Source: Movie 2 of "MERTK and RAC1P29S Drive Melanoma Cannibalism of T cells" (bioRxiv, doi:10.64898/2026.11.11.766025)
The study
The authors co-culture human melanoma cell lines with Jurkat T cells, a human leukaemia T cell line, and ask whether melanoma cells take up other cells and what part the RAC1 P29S mutation, engulfment receptors and the actin machinery play in it.

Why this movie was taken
It shows one half of an isogenic pair. The patient-derived line IGR1 carries RAC1 P29S and BRAF V600E; the cells here are its revertant, in which RAC1 is changed back to wild type (label IGR1-RAC1 WT). A companion movie shows the P29S line. The Jurkat cells were heat-killed (56°C, 30 min) and labelled with pHrodo, a dye that fluoresces when a target has been internalised and acidified; it is shown in magenta over a grey brightfield image. Single panel, 20x, one image per hour for 24 h; clock at lower right in days, hours and minutes from the start of co-culture. Scale bar 200 µm; field about 0.88 x 0.65 mm. The target:melanoma ratio is not stated for this movie.

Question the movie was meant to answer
Over a day with dead T cells, does pHrodo signal appear in this culture, and if so when, where and how much?

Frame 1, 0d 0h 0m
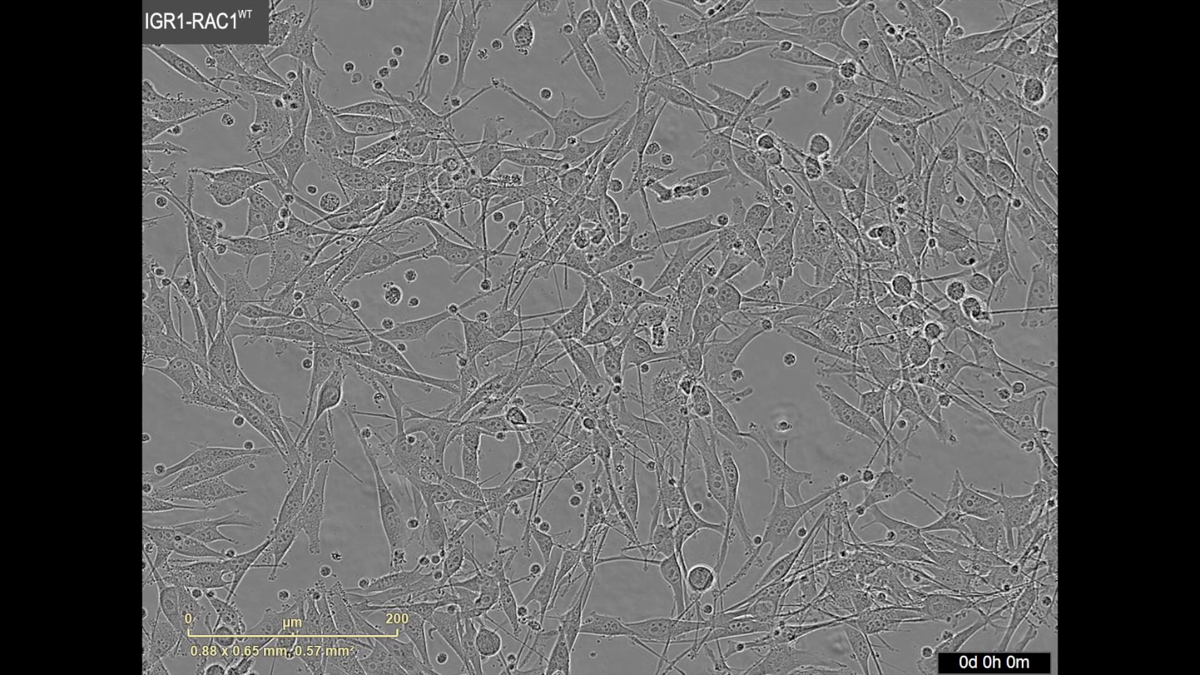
The IGR1 melanoma cells grow as an adherent layer in which BRAF V600E persists but RAC1 has been restored to wild type, and they are now being offered dead T cells. Heat-killed Jurkat cells cannot crawl or invade, so any uptake has to be the melanoma cells' work. In professional phagocytes, receptors recognise ligands on a dead cell, such as exposed phosphatidylserine, and active RAC1 drives branched actin through WAVE and Arp2/3 to push membrane around it. The sealed phagosome then acidifies through its proton pump and fusion with lysosomes. pHrodo reports that late step, so a corpse that is merely bound should stay dark. The experiment asks how much of this wild-type RAC1 supports in a tumour cell.

At the start, the melanoma cells are well spread and mostly spindle-shaped, with long thin processes crossing their neighbours and open gaps between groups. Larger round cells among them are probably dividing or loosely attached melanoma cells. The small, round bodies, about 10 µm wide, are most likely Jurkat corpses, scattered singly in the gaps and against melanoma bodies and processes. Targets are therefore already within reach, but no pHrodo signal is visible, so no acidified uptake is detectable yet.

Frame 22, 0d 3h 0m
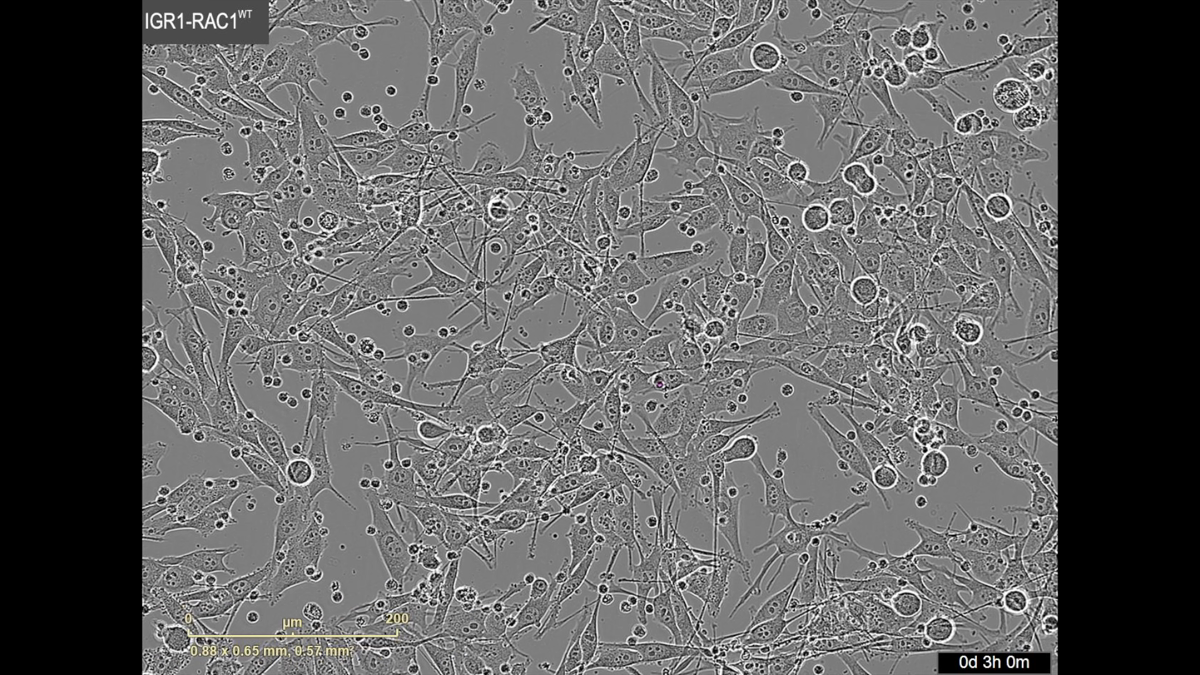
The first acidified target appears at 3 h: a single weak pHrodo spot, no larger than one corpse, beside the nucleus of a small spread melanoma cell near the centre of the culture. At 2 h a rounded melanoma cell stood there with a small corpse-like body pressed against its margin, just where the spot appears once the cell has spread again. That body is probably the cargo, so wild-type RAC1 probably permits some uptake, although a flat view cannot prove it is inside.

Many more Jurkat corpses have sunk onto the layer, mostly within the first hour, and lie singly or in small clusters against melanoma cells. Nearly all stay dark, so contact is not what limits uptake here. Binding, engulfment or acidification could each be the slow step.

Meanwhile the melanoma cells keep cycling. More have rounded up, and one that showed a bar like a metaphase plate at 2 h is pinched in two by 3 h, consistent with cytokinesis. This supports the earlier reading that many large round cells are mitotic. Another, near the edge, blebbed violently at 2 h and is reduced to two granular round bodies at 3 h, probably dying.

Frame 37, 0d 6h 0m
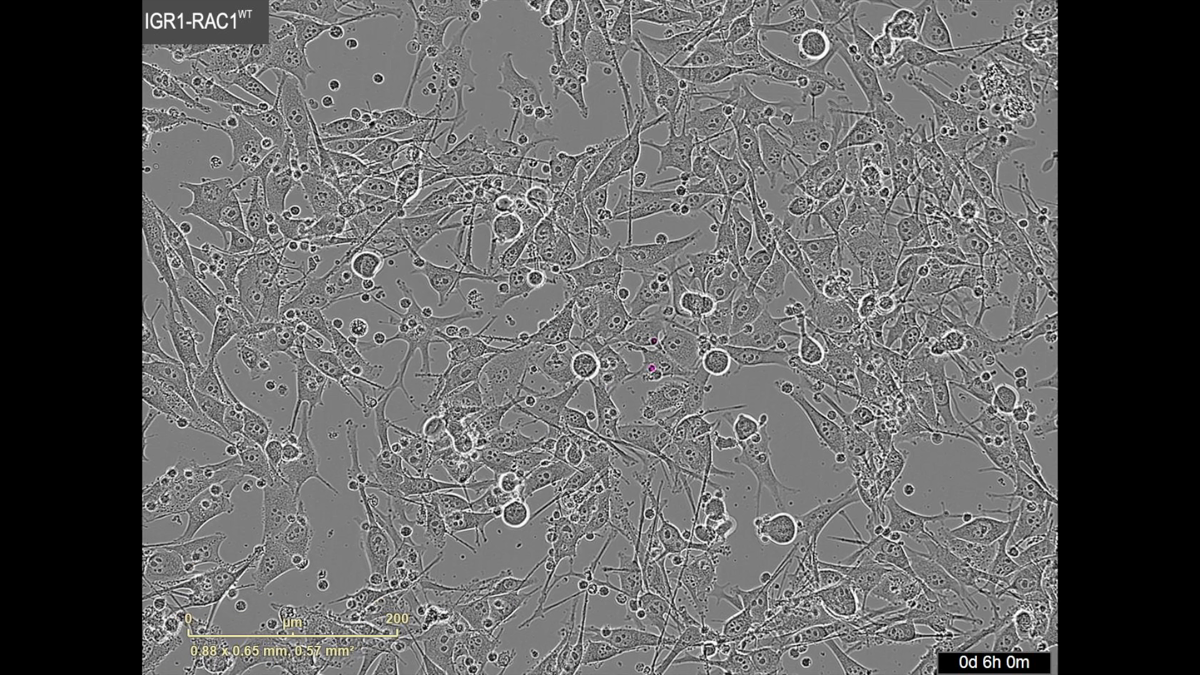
Uptake stays rare but the acidified compartment persists. The first pHrodo spot brightens by 4 h and stays beside the nucleus of the same small melanoma cell through 6 h. A corpse merely resting on top could also stay put, but the lasting, stronger signal favours a sealed phagosome that is still acidifying, probably by proton pumping and lysosome fusion. A second, weaker spot appears at 5 h about 25 µm away and is still there at 6 h. It coincides with a small dark round body inside the outline of the next cell, close to that cell's nucleus, so two melanoma cells each appear to hold one target.

Scores of other corpses touch melanoma cells for hours and stay dark, so completed uptake remains exceptional with wild-type RAC1.

The layer remains proliferative: above these spots, a cell rounds up by 5 h and is a doublet at 6 h, consistent with division. The cell suspected of dying near the edge has broken into granular debris, supporting that reading. It carries no pHrodo, so any engulfment of its remains would go unseen.

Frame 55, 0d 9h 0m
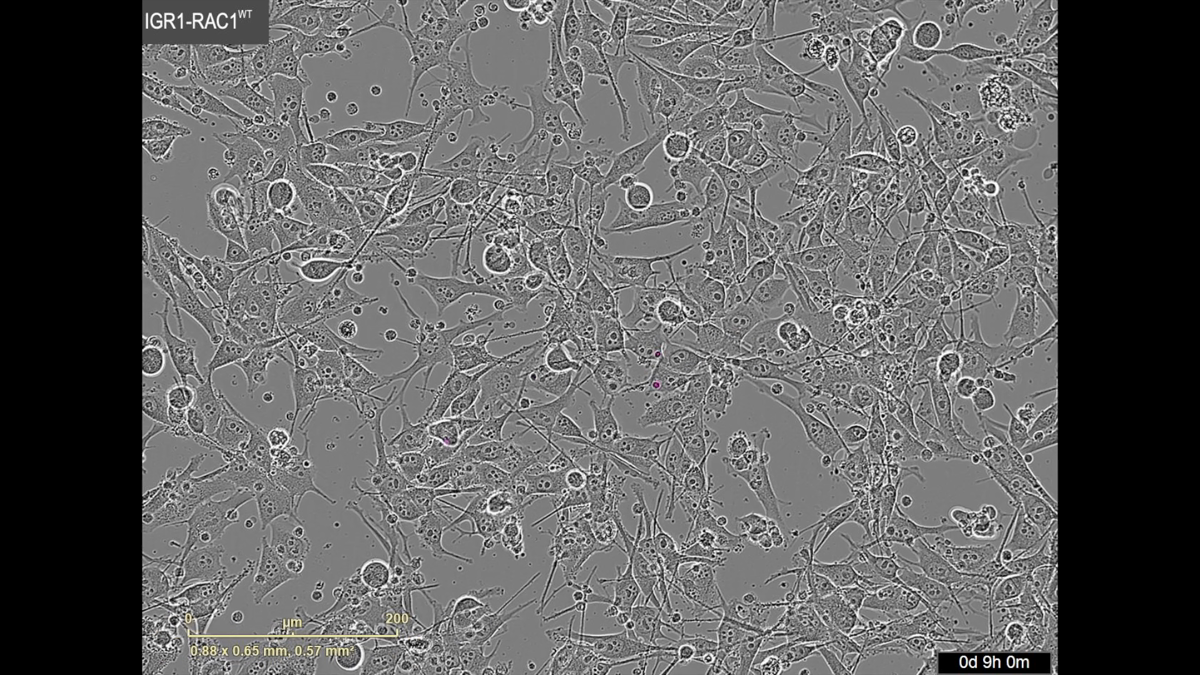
Acidification stays rare but reaches a second part of the layer by 9 h. A faint, irregular pHrodo patch now lies along the margin of a rounded melanoma cell about 200 µm from the first pair. It was dark at 8 h, so it could be a newly acidified corpse or fragment; one frame cannot establish it.

The two older spots keep their spacing of nearly 30 µm, each still within the outline of its own cell. The stronger one stays compact for hours, suggesting a retained compartment with little visible breakup. The weaker one dims at 7-8 h and brightens again at 9 h, more likely a focus change than loss of acidity.

The targets themselves are thinning out: by a rough count, crisp, intact corpses at 9 h are little more than half those at 6 h, with almost no pHrodo to show for it. Lysis, detachment or uptake without acidification could each remove them from view.

A round doublet near the pair at 8 h is no longer round at 9 h, consistent with division and respreading. Two other round cells become lobed by 9 h, from either death or vigorous blebbing during division.

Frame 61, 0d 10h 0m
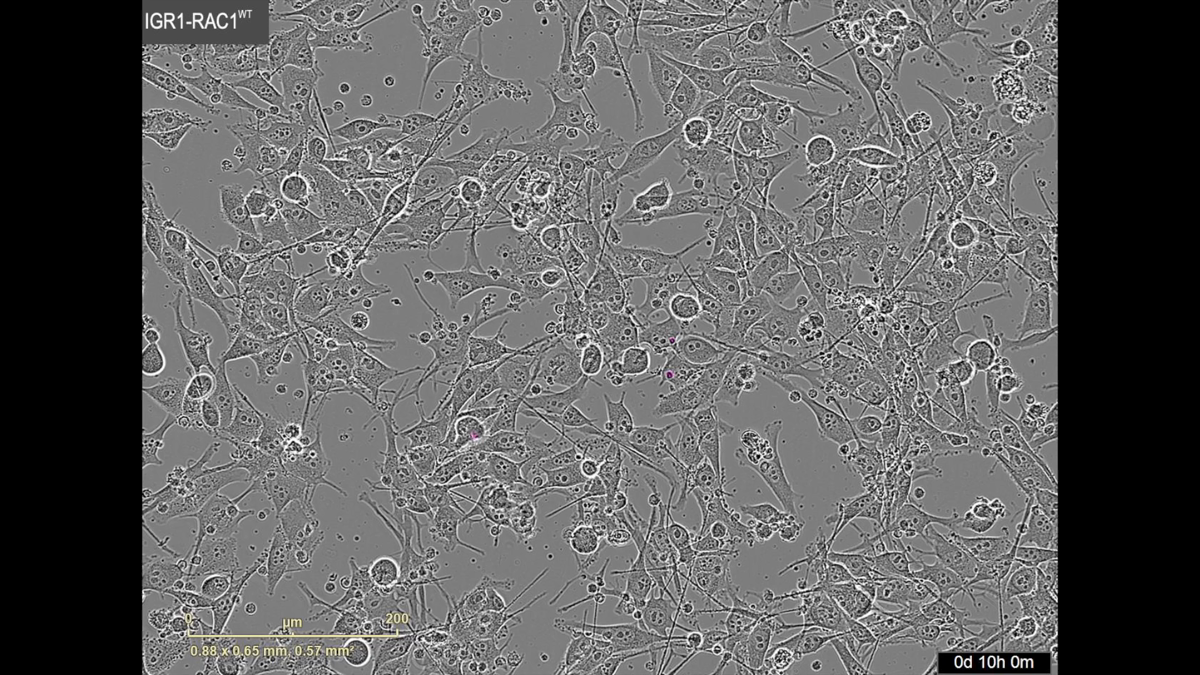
Acidified cargo remains confined to the same three sites, with no fourth pHrodo signal. The third patch persists into a second frame, so it is unlikely to be a one-frame artefact. Between 9 and 10 h it becomes more compact and now overlies the body of its melanoma cell rather than the margin, while that cell rounds fully. Retention through this shape change favours cargo held inside the cell, though a corpse stuck above or beneath it could look the same. The rounding could be mitotic entry, but rounded, reshaping cells have occupied this spot for several hours, so stress is as likely. In macrophage-like cells, ingested particles pass to the daughters at division (PMC2535564), so cargo here could be inherited if the cell does divide.

The two older spots persist, the stronger still compact. Surrounding corpses stay dark, so contact still rarely leads to detectable acidification.

More melanoma cells round up, including beside the pair. One of the cells lobed at 9 h is now a cluster of small granular blebs, favouring death over division for that cell.

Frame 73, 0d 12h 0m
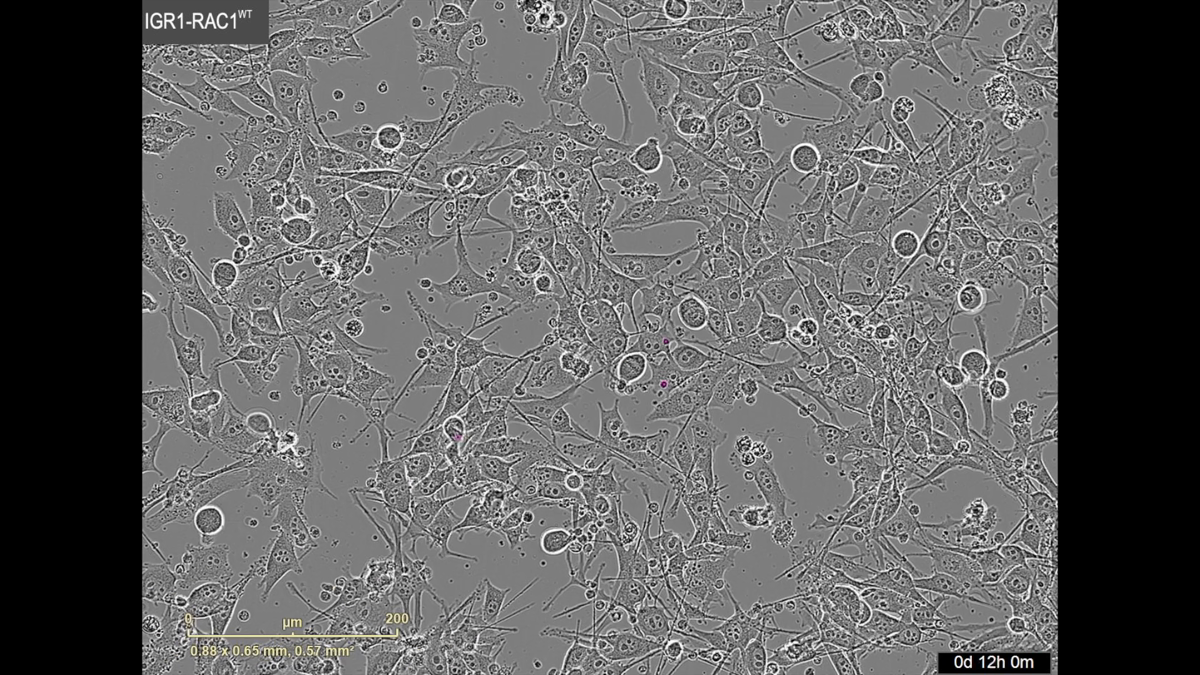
Wild-type RAC1 cells add no detectable acidified cargo by 12 h: the same three pHrodo sites persist, while other corpses touching melanoma cells stay dark. The limiting step therefore still lies after contact, in binding, engulfment or acidification.

The older two spots stand farther apart, about 41 µm against 34 µm at 10 h. Each remains in its own cell, the weaker beside a nucleus with two nucleoli and the stronger in the smaller neighbour, so the change fits two hosts shifting against each other.

The third patch dims at 11 h and returns at 12 h, probably a focus change, but it now sits at the lower margin of its round cell. That leaves open whether it is inside. The host has stayed rounded since 9 h, which is long for a simple mitosis, and is now smaller, which could mean division, mitotic delay or shrinkage; no clear daughter pair settles it.

Elsewhere the melanoma cells keep cycling: one round cell at 11 h is cleft into a doublet by 12 h, consistent with cytokinesis, and others newly round up. A round neighbour of the older spots becomes lobed and granular, possibly dying.

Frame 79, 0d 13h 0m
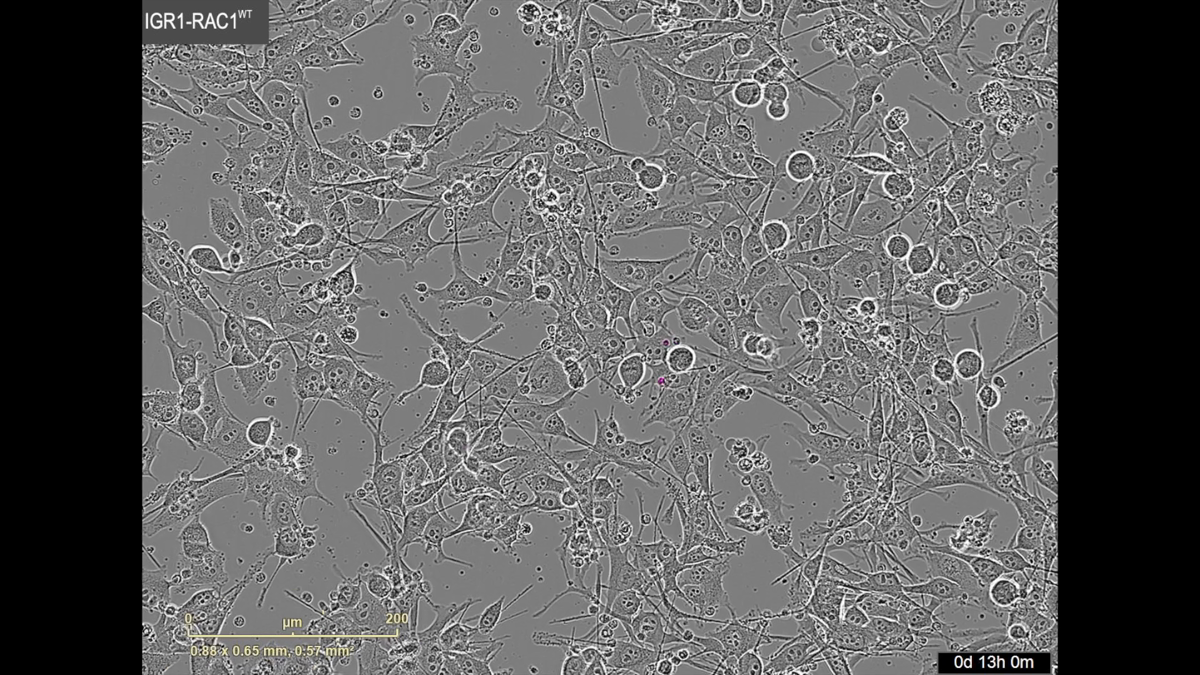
The wild-type RAC1 culture gains no acidified cargo this hour, and only two of its three pHrodo sites are clearly detectable. The third patch falls to a trace at the edge of detection as its round host cell becomes flatter and less refractile. That cell may be respreading and carrying the cargo out of focus. Because the patch dimmed and returned before, I would not call this degradation, release or loss of acidity yet.

The older two spots persist, and their separation falls from about 41 to 36 µm. Movement of their two host cells probably shifts them back and forth. A spread neighbour touching both hosts has newly rounded.

Melanoma cells continue to cycle: the cleft doublet seen at 12 h is replaced by spread cell material, consistent with respreading after cytokinesis, while a fresh small doublet appears nearby. Several other cells round up, so a restructured, active cell layer still takes up few corpses.

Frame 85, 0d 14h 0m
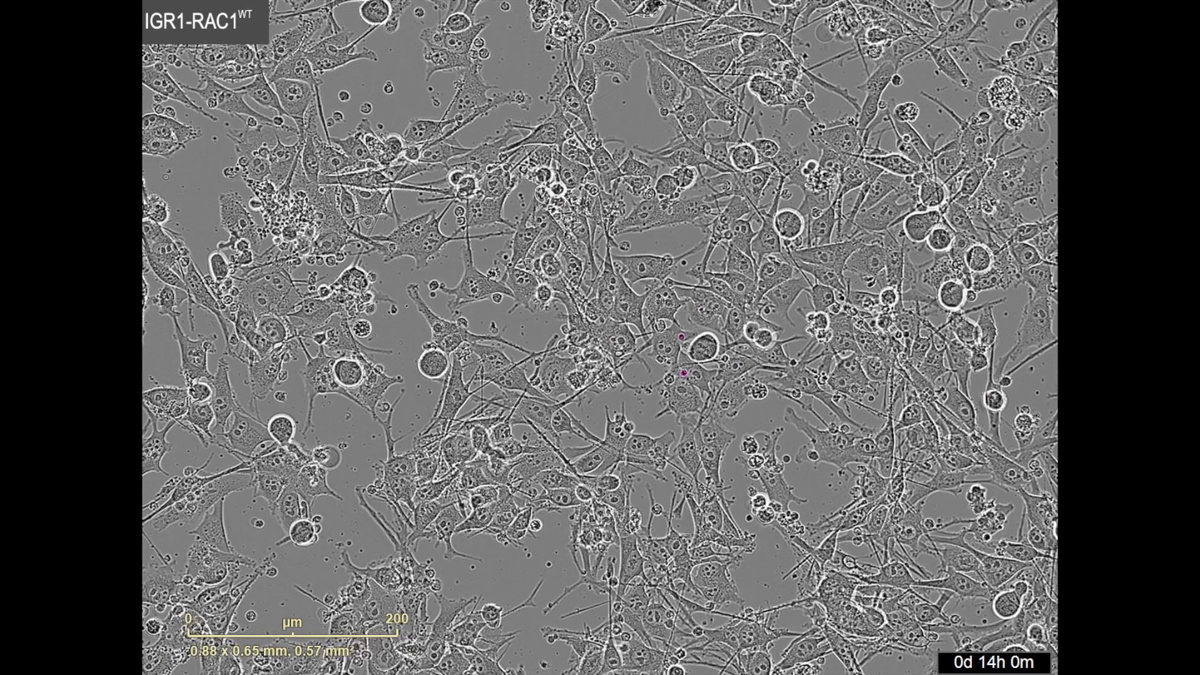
The wild-type RAC1 cells still add no convincing acidified cargo. Two pHrodo sites remain, and the third patch is now undetectable. That makes a passing focus change somewhat less likely, but loss of signal, release and movement out of focus all remain possible.

The two remaining compartments and the round melanoma cell beside them shift the same way by about 15-23 µm, but the whole layer, debris included, shifts about 11 µm that way. Only the remainder reflects biology: the stronger spot and the round cell move about 11 µm against the layer and the weaker spot only a few, while their spacing stays near 35 µm.

The layer both divides and loses cells. Several melanoma cells newly round up, including a previously spread one in the sparser part of the culture, probably entering mitosis. A broad cluster of granular blebs appears where melanoma cells lay intact an hour earlier, most likely a dying cell. This debris carries no pHrodo label, so its clearance would be invisible, while most remaining labelled Jurkat corpses stay dark.

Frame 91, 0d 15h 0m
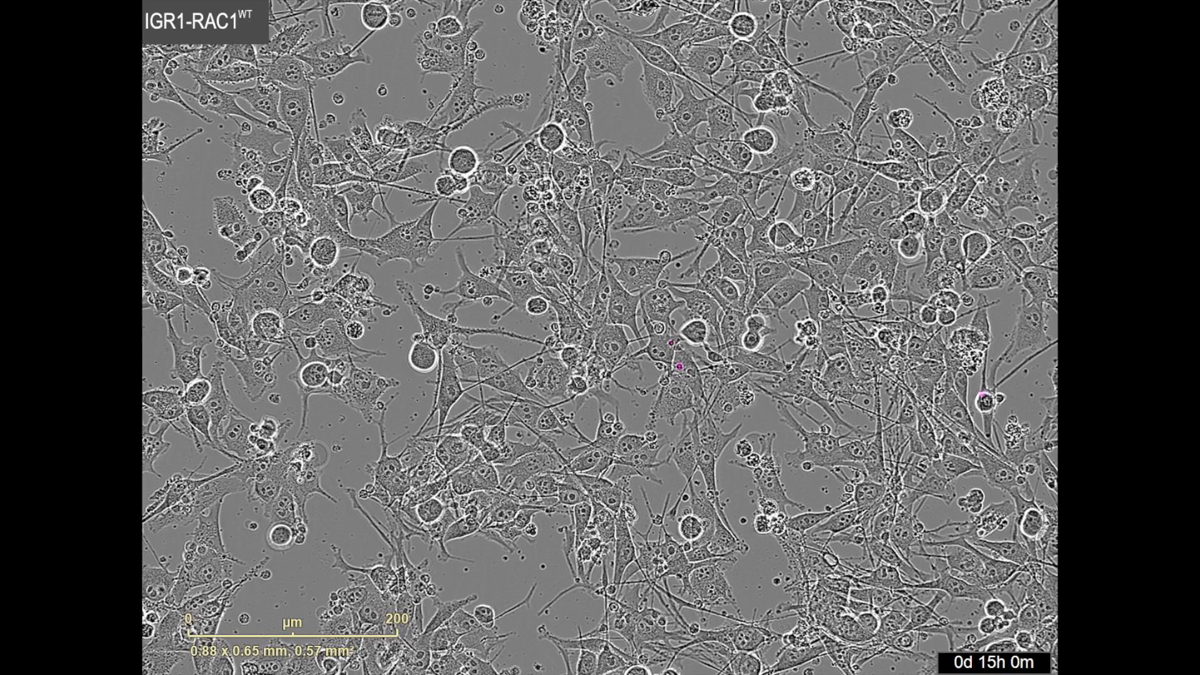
The wild-type RAC1 culture gains one probable acidified site at 15 h, bringing detectable sites back to three. The new pHrodo signal is a small crescent along the upper edge of a compact round body on a thin process, roughly 290 µm from the older pair; this body was dark at 14 h. At nearly twice a corpse's width, the body is more likely a rounded melanoma cell acidifying a corpse or fragment against its cortex than a corpse acidifying unevenly. It lies farther from the pair than the lost third patch did, so a new site is more likely than its return, but one frame cannot settle this.

The older pair closes to about 24 µm, both signals undimmed, as their round neighbour shrinks to a teardrop and shifts. The two host cells are probably closing up as it moves away.

The broad bleb cluster seen at 14 h is largely gone. Its fragments probably detached or dispersed, though unlabelled clearance would be invisible. Other round cells become doublets or small clusters, some consistent with division. Recognisable intact corpses are now several-fold fewer than at 3 h, and nearly all are dark.

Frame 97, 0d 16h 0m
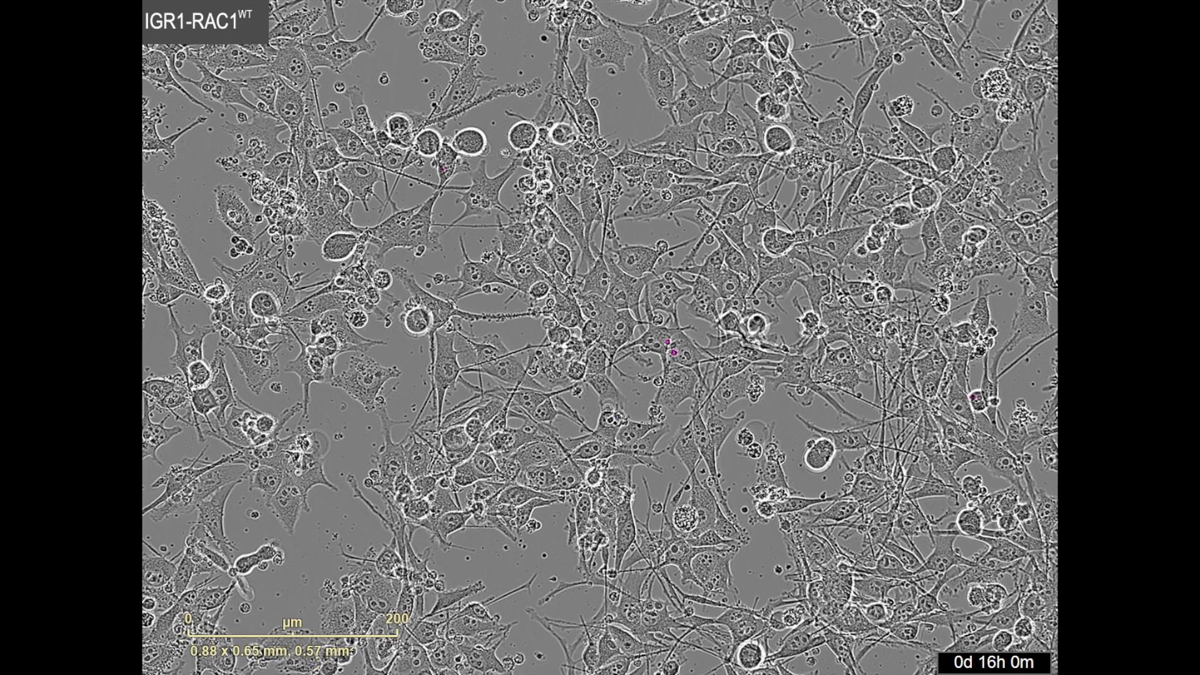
The wild-type RAC1 culture probably gains another acidified site at 16 h, making four detectable spots, still very few. The new pHrodo signal is a faint, irregular speckle over a small granular body, about 275 µm from the older pair, just beneath a row of rounded melanoma cells. It could be a fragment starting to acidify, but one weak frame cannot establish uptake.

The crescent seen at 15 h persists as a more compact spot at one side of its round body. That supports a real signal, and cargo at the edge of a small rounded melanoma cell remains the better reading.

The older pair closes from about 24 to 11 µm as their two hosts come into direct contact. Each spot keeps its own cell, the weaker beside the nucleus with two nucleoli and the stronger at the facing margin of the neighbour, so closeness here does not mean a shared host. Their teardrop-shaped neighbour is no longer rounded, probably having respread.

Several melanoma cells newly round up, while one formerly round cell becomes covered in granular blebs, probably dying.

